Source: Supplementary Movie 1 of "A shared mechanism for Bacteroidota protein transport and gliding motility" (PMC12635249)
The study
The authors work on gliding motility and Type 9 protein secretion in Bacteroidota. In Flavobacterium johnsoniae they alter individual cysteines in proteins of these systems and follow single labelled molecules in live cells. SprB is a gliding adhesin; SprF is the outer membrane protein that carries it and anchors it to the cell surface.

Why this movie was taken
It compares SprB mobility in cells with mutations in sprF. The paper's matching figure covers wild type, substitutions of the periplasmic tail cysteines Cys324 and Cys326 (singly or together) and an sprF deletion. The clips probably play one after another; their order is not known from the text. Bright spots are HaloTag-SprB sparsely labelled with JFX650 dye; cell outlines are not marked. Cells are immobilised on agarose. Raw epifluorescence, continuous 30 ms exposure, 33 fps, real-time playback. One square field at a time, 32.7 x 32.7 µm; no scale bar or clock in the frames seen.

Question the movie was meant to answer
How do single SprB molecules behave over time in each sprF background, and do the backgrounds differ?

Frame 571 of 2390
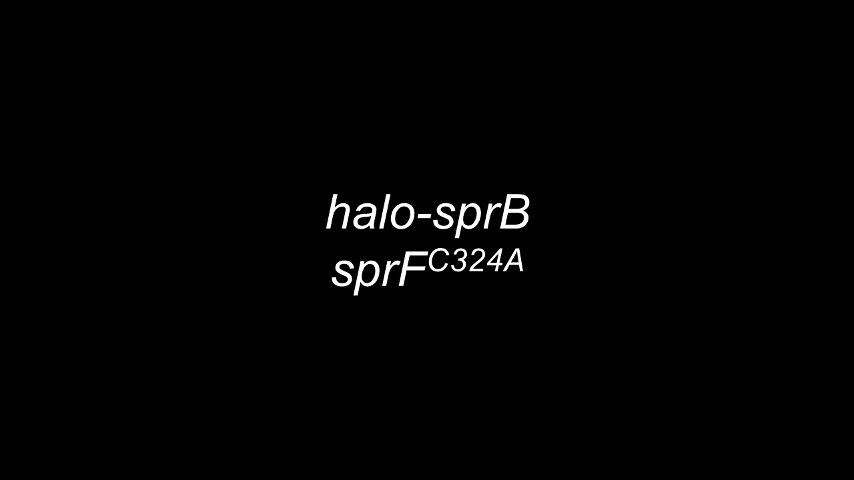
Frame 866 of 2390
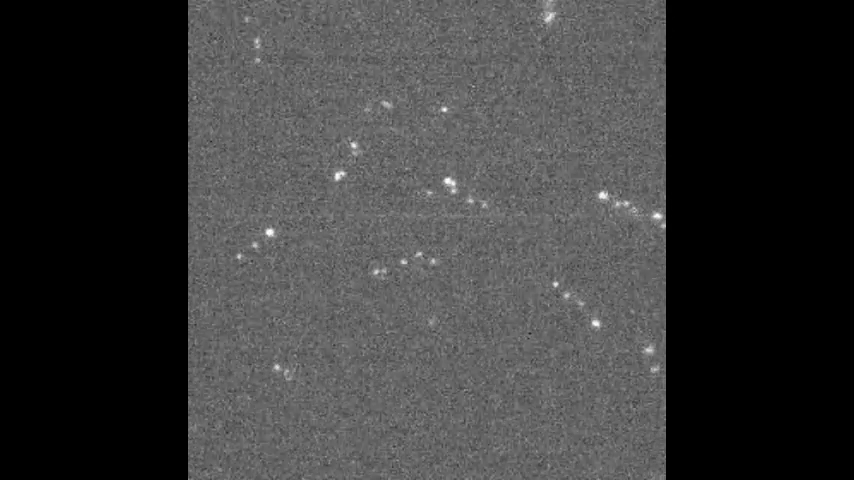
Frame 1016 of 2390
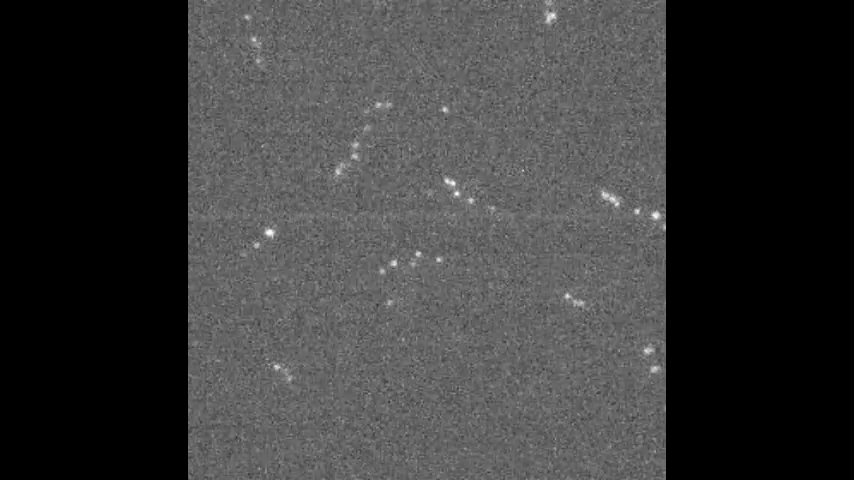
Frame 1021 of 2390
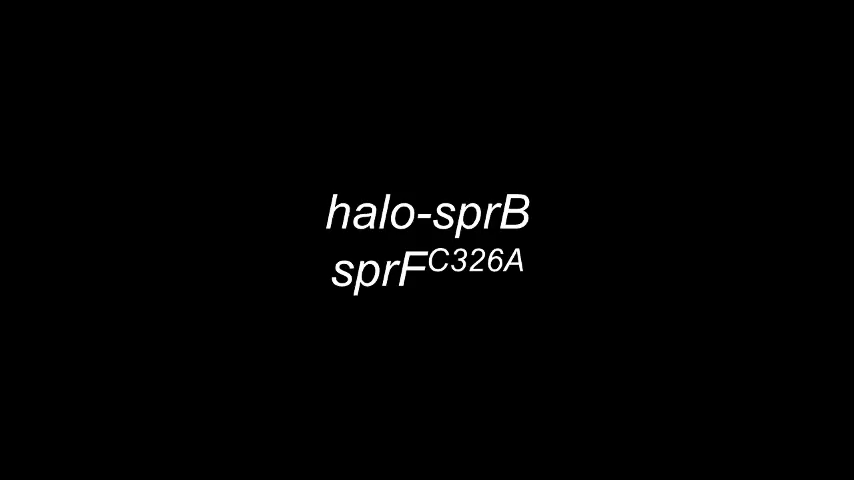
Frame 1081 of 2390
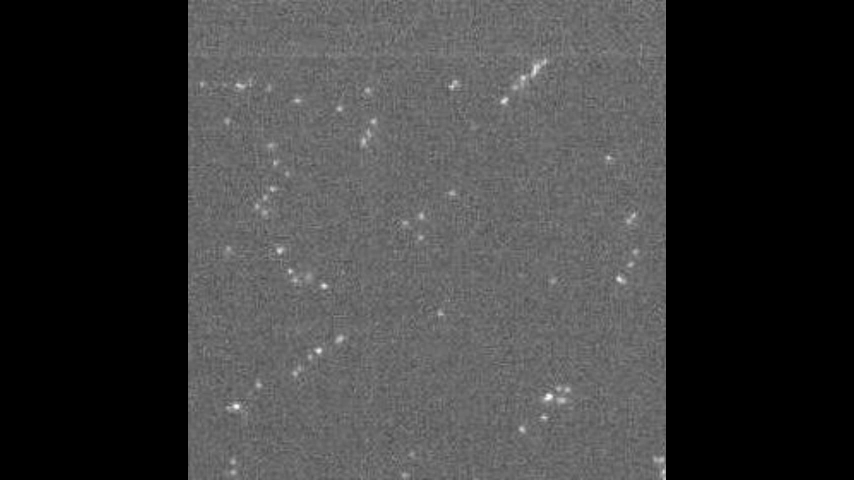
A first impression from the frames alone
Running SprB passes stalled SprB in the same row without displacing it. Seen, with speeds from the notes: molecules cross 5-6 µm at 2-3 µm/s along rows whose other foci hold position. Inference: if a row is one cell, stalled adhesins are neither obstacles on the path nor passengers on the moving track. Either the stalled SprB-SprF is unhooked from the track while anchored elsewhere, or there are parallel lanes. This puts the mutant defect at each SprF's hook to the drive, not in the motors. Cell outlines are missing, so one row being one cell is an assumption.

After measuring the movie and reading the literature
Running adhesins pass stalled ones, barely moving them
In two rows of spots in a gliding-bacterium mutant, single adhesin molecules race end to end past stalled copies that shift by about a tenth of a micrometre or less, which fits the paper's own explanation that only some adhesins are locked to the moving track.

Flavobacterium carries the adhesin SprB on its outer-membrane partner SprF along a moving helical track. The first reader saw running SprB pass stalled SprB in sprF C324A cells.

What cannot be tested comes first. The movie has no cell outlines, no track label and no depth, so it cannot show that runner and stalled molecule share a surface or that the track moves under the stalled one. And one measurement goes against 'without displacing it': in the upper-left row stalled foci moved forward by 32 ± 14 nm at passes, 11 of 14 positive, which a simulation of static spots does not reproduce. One stalled focus there also left as a runner passed, in the opposite direction.

The passing itself is clear. Of eight rows drawn in the C324A clip, two have a sustained runner zig-zagging across three or four stalled traces, and one has a runner alone. Runners go 2.0-2.2 µm/s in the upper-left row, 3.0-3.2 in the arc and 2.0 alone. In the upper-left row speed beside a stalled focus equals speed away from it; in the arc it is slightly lower, 3.29 against 3.50. Over 32 in-lane passes the net shift was +7 ± 10 nm; the arc alone gave -13 ± 12. With matched windows the mean absolute shift was 44 nm at passes and 36 nm without. So stalled foci are not carried along, to about 0.1 µm; a smaller nudge in one row stays open. Twelve passes were within 100 nm in projection, but could be on opposite faces. Six of seven foci lie within the runner's envelope; the seventh is probably off the cell.

Runs past stalled foci also appear in the other cysteine mutants, in one WT row, and weakly in one of two gldK C343S rows, by eye. Passing is therefore not specific to C324A.

The source paper already holds the substance. It reports sustained and short movers in C324A, draws both in one outlined cell, shows partial SprF-GldK linkage, attributes the mix to that, and finds SprC running normally. That places the defect at the SprF-track hook, as the reader inferred. The reader's 'anchored elsewhere' is unsupported: stops can be slowly diffusive, and some foci drift. Overtaking and multiple lanes are also in print (PMC9870892).

What remains new is a small per-pass measurement from two rows, with one row hinting at a nudge. The finding is real in the main, but ordinary once the paper is read.

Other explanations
Parallel lanes or different helical strands, compatible with the above: about 60% that they contribute. For: runner uses two transverse lanes; published overtaking and multi-rail model. Against as sole cause: does not explain the many stalled foci.
Front versus back of the cell: not excluded for any of the 12 close passes; untestable in this 2D movie.
Different overlapping cells or stuck dye: likely for arc c (outside the envelope, y -492 nm against -144 to +343); about 10% for the others.
Runner nudges stalled foci: about 20%. For: UL +32 ± 14 nm, c/c2 5 of 5 positive, simulation does not reproduce it, departure at frame 600. Against: arc -13 ± 12 nm; shifts are about half a pixel from two rows and pass-to-pass scatter is larger.
Motors stopped cell-wide: does not fit the 2 rows with a full-speed runner or SprC movement in the paper.
Repeated or spliced frames: not supported.

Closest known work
PMC12635249 (source, opened): same coexistence in C324A cells, same hook-to-track explanation, SprC control. Left over: per-pass displacement and runner-speed numbers.
PMC9870892 (opened, passages read): nearest other paper. SprB overtakes slower SprB (2.4 against 1.2 µm/s), SprB can stop and restart, multi-lane track proposed. Differs: antibody-labelled SprB, no SprF cysteine mutant, no displacement measurement in the passages read.
PMC8986121, PMC12239597: openings only, not opened.

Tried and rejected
Blob detection was too noisy to follow runners and was replaced by a path tracker. The arc path was hand-corrected near frames 673-709. The first null lacked matched gaps (27 nm); the matched null (36 nm) removes part of the excess scatter but drops UL a and arc a. My earlier suggestion that runner light biased the UL c/c2 centroids is withdrawn: the simulation gives +2 ± 9 nm. Arc c rejected as on-cell.

